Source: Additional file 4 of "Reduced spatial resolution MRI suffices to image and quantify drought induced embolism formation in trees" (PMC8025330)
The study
The authors use a small 0.25 T magnetic resonance imaging (MRI) scanner to image the main stems of a spruce and a beech sapling as they dry on the bench. They ask how far spatial resolution can be lowered when monitoring embolism (loss of water from the xylem conduits).

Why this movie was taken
It is the beech (Fagus sylvatica, 3 years old) series, showing one stem in cross-section (16 mm diameter, 5 mm slice). Rows are greyscale maps: A, water content; T2, signal relaxation time; A*T2, their pixel-by-pixel product, used to detect water-filled vessels. Columns are matrix sizes 32x32, 64x64 and 128x128 (pixels 0.72, 0.36 and 0.18 mm wide). The printed clock gives hours relative to cutting the stem 5 cm above the soil; negative times are the intact tree. Water potential (MPa) is also printed when available. Image sets repeat every 25.3 min. Consecutive images were averaged in a sliding window, and outlier pixels were set to zero, so isolated black pixels can be processing artefacts.

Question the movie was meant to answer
Do the maps change as the stem dries, when and where, and how does what can be seen compare between the three resolutions?

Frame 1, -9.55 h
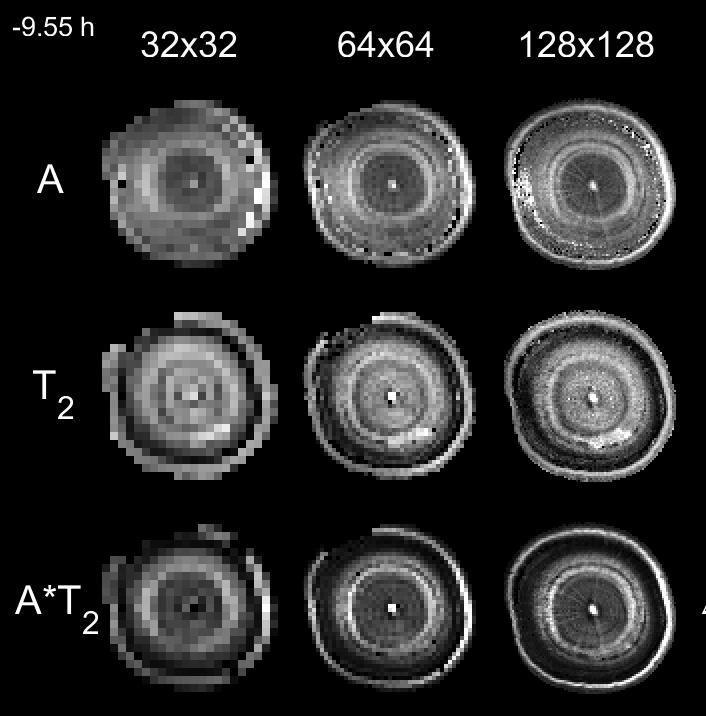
A young beech stem moves water from root to leaf through its xylem, where vessels run among fibres and living parenchyma, and rays link wood to bark. Beech is diffuse-porous, with vessels narrower than even the finest pixel here, so each pixel averages many conduits and their neighbours. Transpiration pulls this water under tension. If the supply is cut, tension rises until air enters vessels and empties them (embolism). Because free water in wide lumens generally relaxes slowly, such emptying should lower both A and T2, and most clearly their product.

The tree is still intact, 9.55 h before cutting, so this is the hydrated baseline. Water is unevenly distributed: A*T2 is high in concentric xylem bands, probably vessel-rich earlywood of the annual rings, around a drier core crossed by fine radial lines, probably rays. The small bright centre is probably pith. The outermost bright rim is probably living bark and cambium; just inside it, T2 is short although A is not correspondingly low, suggesting water confined in small spaces rather than absent. One xylem sector has unusually long T2, perhaps from wider conduits.

At 64x64 the main bands persist but the rays fade; at 32x32 the bands merge into one broad, water-rich ring. Gaps in the rim at these resolutions are probably processing losses.

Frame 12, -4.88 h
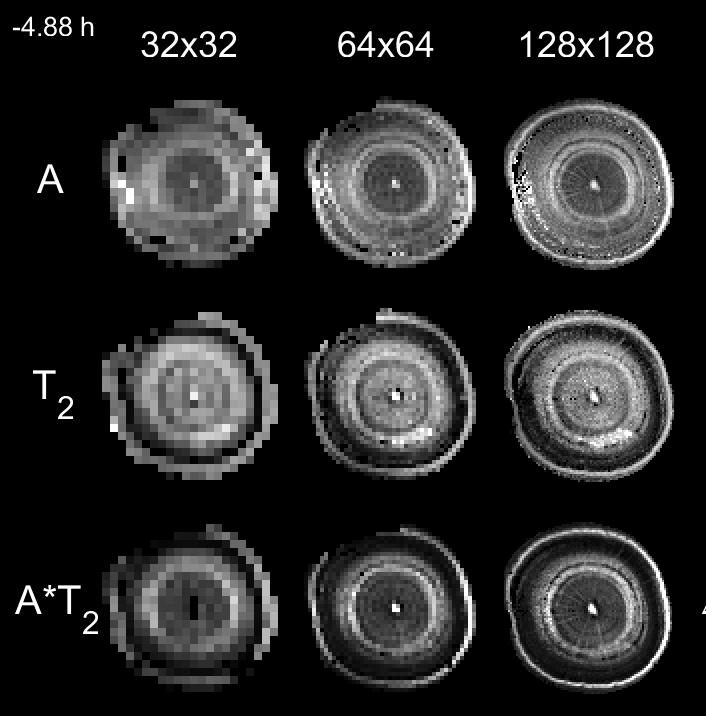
The intact stem keeps its water over these 4.7 h, as expected while roots can still replace what the leaves draw. At 128x128 the xylem bands in A*T2, the drier core with its rays and the long-T2 sector all persist, with no zone dimming progressively. The vessels therefore show no detectable embolism, although scattered emptying within these averaged pixels could go unseen.

What varies is mostly the outer wood and rim, where pixels brighten or drop out and then return, so this is not tissue losing water. T2 is short there, and a signal that decays so fast probably makes A hard to fit. My earlier inference of confined water there still fits the short T2, but the A values are less secure than I implied.

The pith has not dried either: its black A*T2 pixels at 32x32 come and go, while the finer maps keep it bright. This flicker, largest at 32x32, is the background that drying must exceed.

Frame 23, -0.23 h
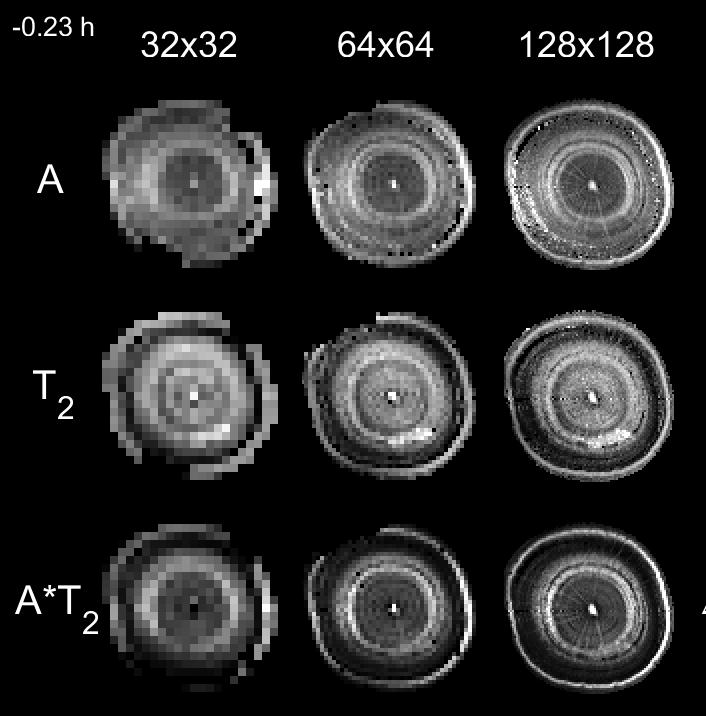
The intact stem still holds its water a quarter of an hour before cutting, so uptake by the roots is probably keeping pace with whatever the leaves draw. The maps cannot show how fast sap is flowing, and no water potential is printed. In A*T2 at 128x128 the xylem bands stay bright, the core stays drier with its rays and bright pith, and the sector of long T2 persists, so over more than nine hours there is no sign of vessels emptying.

The bark and cambium have not lost water either. At 32x32 their rim now breaks in new places and closes in an old gap, but at 128x128 the same tissue remains a continuous, water-rich ring. A thin living layer probably fills only part of each coarse pixel, which makes it easily rejected as an outlier. Embolism after cutting should therefore be sought as lasting dimming of the inner xylem bands, which all three resolutions hold steady.

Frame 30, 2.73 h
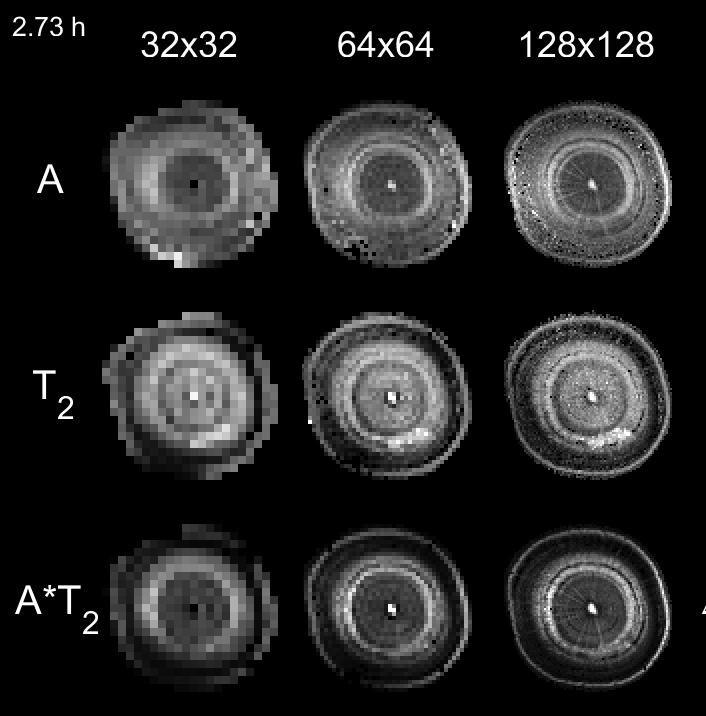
The cut beech stem is losing water mainly from its bark, while its xylem vessels largely stay full. In A*T2 at 128x128, the rim of living bark and cambium is only slightly dimmer at 0.6 h, but falls to about half its intact level by 2.3 h and stays there. A and T2 both fall. Unlike the earlier flicker, this fading runs around the rim at all resolutions, with breaks at 64x64 and 32x32.

Without root supply, stem water potential presumably falls, so elastic living bark cells probably give up water to the xylem through the rays. Evaporation through the bark could contribute, and no water potential is printed. In other beech saplings, elastic stem tissue dehydrated after embolism, not before it (PMC12583245), so evaporation deserves weight here.

The wood is not untouched. The bands and the long-T2 sector lose a little A*T2, and A in the outer wood drops by about 12% at every resolution, while the core changes by only about 5%. The outer wood's A is unreliable pixel by pixel, but its average falls together at all three. Widespread embolism has not begun; a few vessels or nearby cells may be releasing water.

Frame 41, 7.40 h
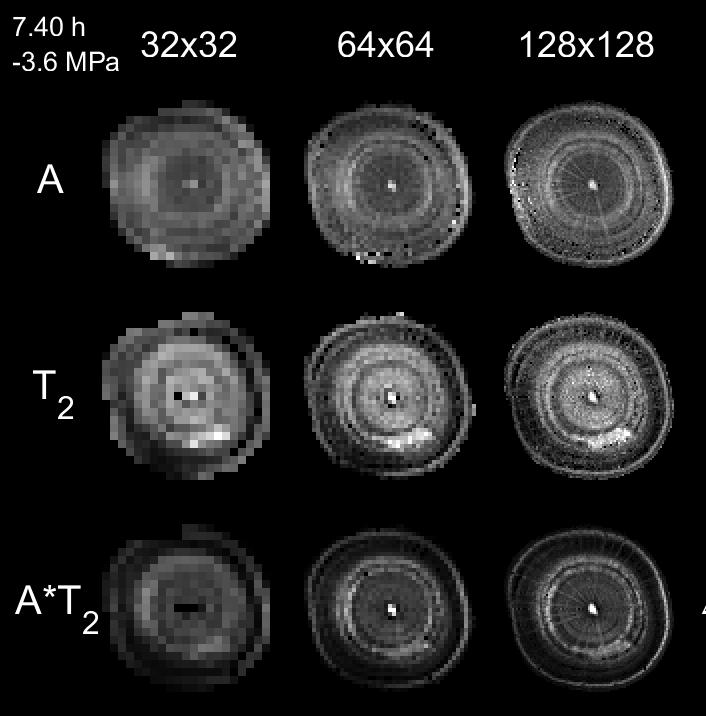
The beech xylem is now losing water in its vessel-rich bands, most likely because vessels are embolizing. At 128x128, A*T2 drops first at the inner margin of the innermost band, by about a quarter at 4 h, then in the band itself, to about 60% of its intact level by 7.4 h, and more slowly in the next band outward. The loss is uneven around the stem, leaving some arcs brighter. Water potential reads -2.8 to -3.2 MPa as the fading sets in and -3.6 MPa now; beech stems elsewhere lose half their conductivity at -2.7 to -2.9 MPa (PMC6492020, PMC12583245).

A and T2 both fall in the bands, A by about a quarter and T2 by about a sixth, as expected if wide, slowly relaxing lumens empty first and leave water in smaller spaces. Water loss from fibres or parenchyma could contribute.

The core hardly changes. The long-T2 sector persists after its small early loss, so it is not emptying with its neighbours. Rays stand out more in A because they hold their signal while the surrounding wood dries. The bark dims further.

All resolutions show the same proportional loss; 32x32 shows a ring that fades unevenly, without separate bands.

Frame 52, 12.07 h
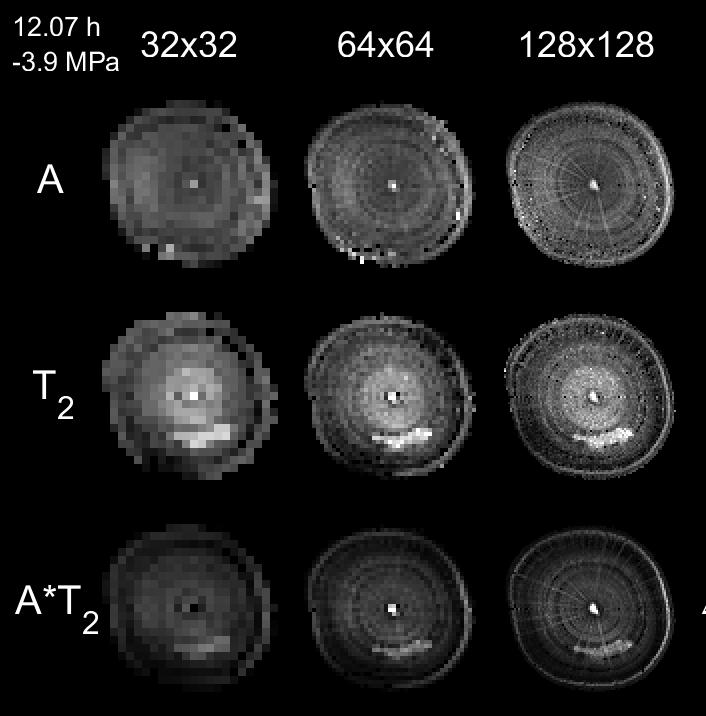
Most of the beech xylem's vessel-rich bands have now lost their mobile water, so embolism is probably widespread. At 128x128 their A*T2 arcs remain clear at 8.3 h, fade strongly by 9.9 h and are level with the core by 12 h, at less than half their intact value. The outer band empties last. T2 has kept falling there, to about 70%, and is now shorter than in the core, whereas A is still about 30% higher than in the core. The bands therefore still hold water, probably in smaller spaces such as fibres, walls and narrow conduits; the product looks level because more water is offset by faster relaxation.

Water potential falls to -3.9 MPa and repeats that value from 9.9 h, which may be a single reading carried forward. Leaf stomata have probably been shut for hours, since beech saplings lose half their stomatal conductance near -1.5 MPa (PMC12583245).

The long-T2 sector survives as a sharp crescent, so my guess of wider conduits looks doubtful; isolated vessels or water-rich living tissue would fit better. Pith and rays also stay wet, which suggests that living cells keep water while neighbouring conduits empty.

All resolutions show the bands' loss and the crescent, but 32x32 hides the rays.

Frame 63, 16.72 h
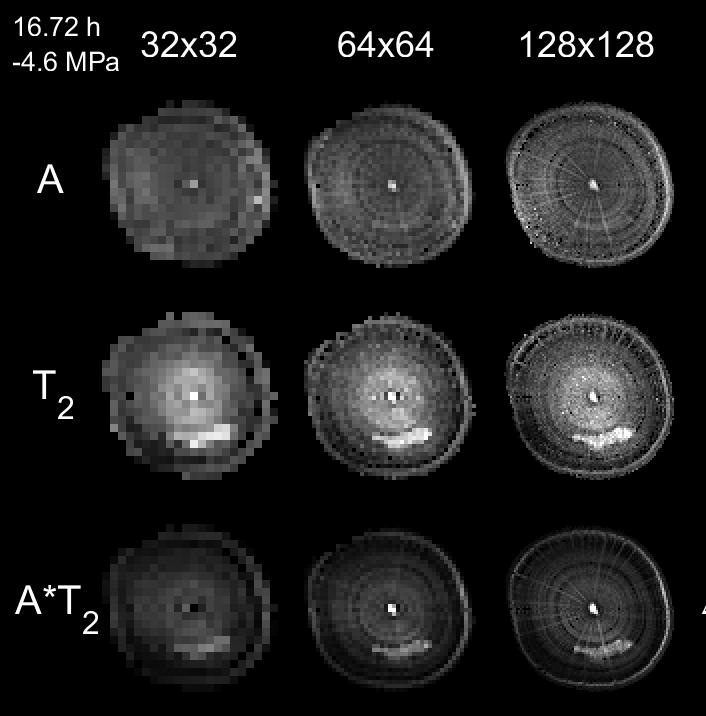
The beech xylem goes on drying, but more slowly and in a different way. In A, the bands lose roughly another tenth between 12 and 16.7 h and the outer wood almost as much, at all three resolutions, while the core does not change. A*T2 shows less of this: the innermost band holds nearly steady and the outer bands dim slightly. T2 has stopped falling and lengthens a little in the inner bands, so the product understates the loss. Water potential meanwhile falls from -3.9 to -4.6 MPa.

Water that leaves without shortening T2 is probably not coming mainly from wide vessels. It may be draining from fibres and narrow conduits with faster-relaxing water; in a diffuse-porous tree studied by micro-CT and cryo-SEM, fibres gave up water only under severe dehydration, while ray cells kept theirs (PMC7496847). Some remaining vessels could still be emptying.

The pith, rays and long-T2 crescent stay wet. Their persistence fits living cells or hydraulically isolated conduits, but does not decide between them.

Water potential steps to -4.5, then -4.3, then -4.6 MPa, each value repeating across frames; the brief rise is probably measurement scatter rather than refilling.

At 32x32 the pith drops out of A and returns, which is not drying.

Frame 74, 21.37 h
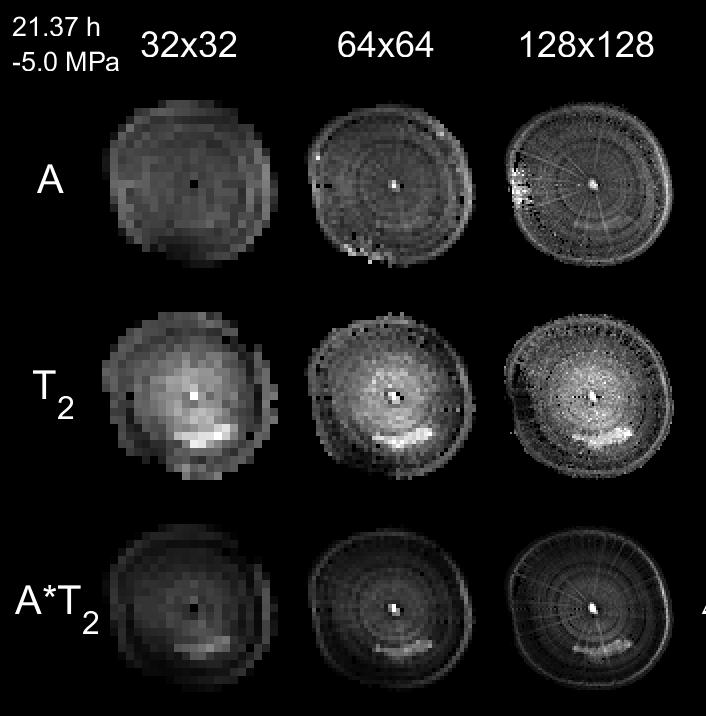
The beech xylem keeps losing water slowly as the stem dehydrates. Between 16.7 and 21.4 h, A falls by about another tenth in the bands and the outer wood at every resolution, and the bands, once far wetter than the core, are now almost equal to it. The core holds its signal. A*T2 in the bands dims only slightly, because the T2 of the remaining water lengthens a little. Water potential steps from -4.6 to -5.0 MPa by 19.3 h. With most vessel water gone, loss through leaves and bark probably draws on fibres and narrow conduits. The pith, rays and long-T2 crescent still hold water.

The outer wood has not refilled, although one patch brightens strongly in A at 128x128 from about 19.7 h. T2 there is very short and A*T2 does not rise, so a fast-decaying signal is probably making A unstable. At 64x64 the bright patches lie in other sectors, which argues against a local tissue event. The pith blacks out in A at 32x32 from 19.3 h, but finer maps show it wet.

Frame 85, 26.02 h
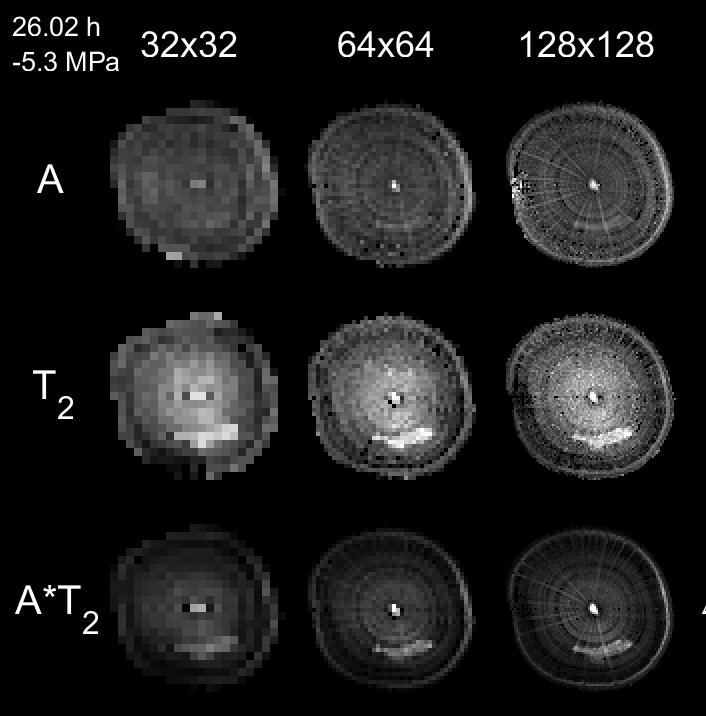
The beech stem's water loss has slowed almost to nothing in these maps. Water potential steps from -5.0 to -5.3 MPa by about 22.6 h and repeats that value to 26 h, yet A in the former bands falls by only about 5-8%, little more than in the core, and A*T2 barely changes. The remaining water is probably held in walls, narrow lumens and living cells, so a further fall in potential releases little.

The pith, rays and long-T2 crescent remain wet. The crescent holds about a third more signal in A than the drained wood beside it, and its T2 is more than half as long again, so both extra water and slow relaxation set it apart, slow relaxation more.

The outer wood's bright A patch fades, shifts and partly returns at 128x128, and the 64x64 patches vanish by 26 h, without matching changes in A*T2; this supports unstable fitting rather than refilling. The pith also reappears in A at 32x32, now across two coarse pixels, probably because it straddles them, confirming that its earlier blackout was not drying.

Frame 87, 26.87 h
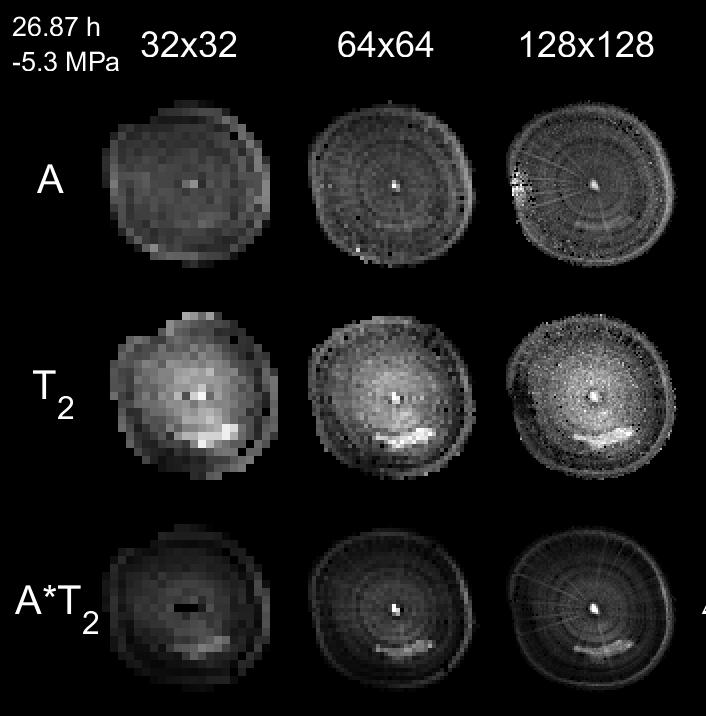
The beech stem did not visibly change over these 0.85 h. The inner A*T2 bands at 128x128 stay almost level with the core, and the pith, rays and long-T2 crescent stay wet. Water potential still reads -5.3 MPa, but this may be a reading carried forward, so it does not show that drying has stopped. Water held in walls, narrow lumens and living cells probably leaves too slowly to register in under an hour.

The pith turns black in A*T2 at 32x32 while both A and T2 still show signal there, so this is outlier rejection rather than drying. Bark and outer-wood signals also flicker: a bright A patch at 32x32 flares and fades, and a stretch of rim at 64x64 drops out and returns. None of these is matched across resolutions. All three still show the crescent and the loss of the vessel bands, but only 128x128 clearly resolves the persistent rays.

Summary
A beech stem carries water under tension in narrow vessels among fibres and living cells, and air entry empties those vessels. While the tree was intact (-9.55 to -0.23 h), its water stayed steady: A*T2 was high in the concentric xylem bands, pith and bark. After cutting, the bark dimmed first, to about half by 2.3 h, through release of stored water, surface evaporation or both, while the wood lost only a little. From about 4 h, at -2.8 to -3.2 MPa, the vessel-rich bands faded from the inner margin outward and unevenly around the stem. They had lost half of what they would lose by about 6.5 h (-3.2 MPa) and were level with the core by 12 h (-3.9 MPa). Embolism is the likely cause, though the maps cannot exclude some loss from fibres. Drying did not stop there: A fell by about another fifth in the bands and outer wood from 12 to 21 h, with little change in A*T2, before slowing as the potential reached -5.3 MPa. That later water probably came from fibres and narrow conduits. Core, pith, rays and a long-T2 crescent stayed wet.

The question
Yes, the maps change, and all three resolutions show it. Comparing -0.23 with 12.07 h, the bands disappear most clearly in A*T2, which falls to about 45% of its intact value at 128x128, 64x64 and 32x32 alike. A and T2 fall together during this loss; afterwards A keeps falling while T2 stays level or lengthens slightly, so A shows the late drying best. At 128x128, rays, separate bands and patchy loss are resolved; 64x64 keeps the main bands and crescent; 32x32 shows one unevenly fading ring and the crescent, with an unreliable pith and rim. The movie answers clearly when and where signal is lost and what each resolution shows. It answers embolism itself only partly, because one stem was followed without counting vessels or measuring conductivity.

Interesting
1. The long-T2 crescent, present before cutting, loses about 15% of its A*T2 in the first 3 h and then holds to -5.3 MPa. It follows the ring on one side only, so it could be tension wood, wound tissue or isolated vessels. Persistence is certain, identity is a guess. Test: section and stain that sector for gelatinous fibres and parenchyma, and use micro-CT to look for filled vessels.

2. Bark loses half its eventual A*T2 drop nearly five hours before the main xylem band. In other beech saplings the order was reversed: half the conductivity was lost at -2.9 MPa and half the elastic stem water only near -5.7 MPa (PMC12583245). Here the rim had already halved when the first reading, -2.8 MPa, appeared. The order is clear; whether it reflects buffering or evaporation is not. Test: seal the bark, or remove it and seal the wood, then compare the potential at which the bands fade, alongside stem diameter.

3. The outer wood has short T2 even in the intact tree, although this young xylem would be expected to conduct. Its A falls to about 60% over the movie at every resolution, yet A*T2 falls only to about three quarters at 128x128 and 64x64, so a product-based measure may miss drying there. It may have narrower lumens or more wall-bound water. I am fairly sure of the short T2 and the average decline, less so of the cause. Test: dye uptake, vessel measurements and shorter-echo MRI.

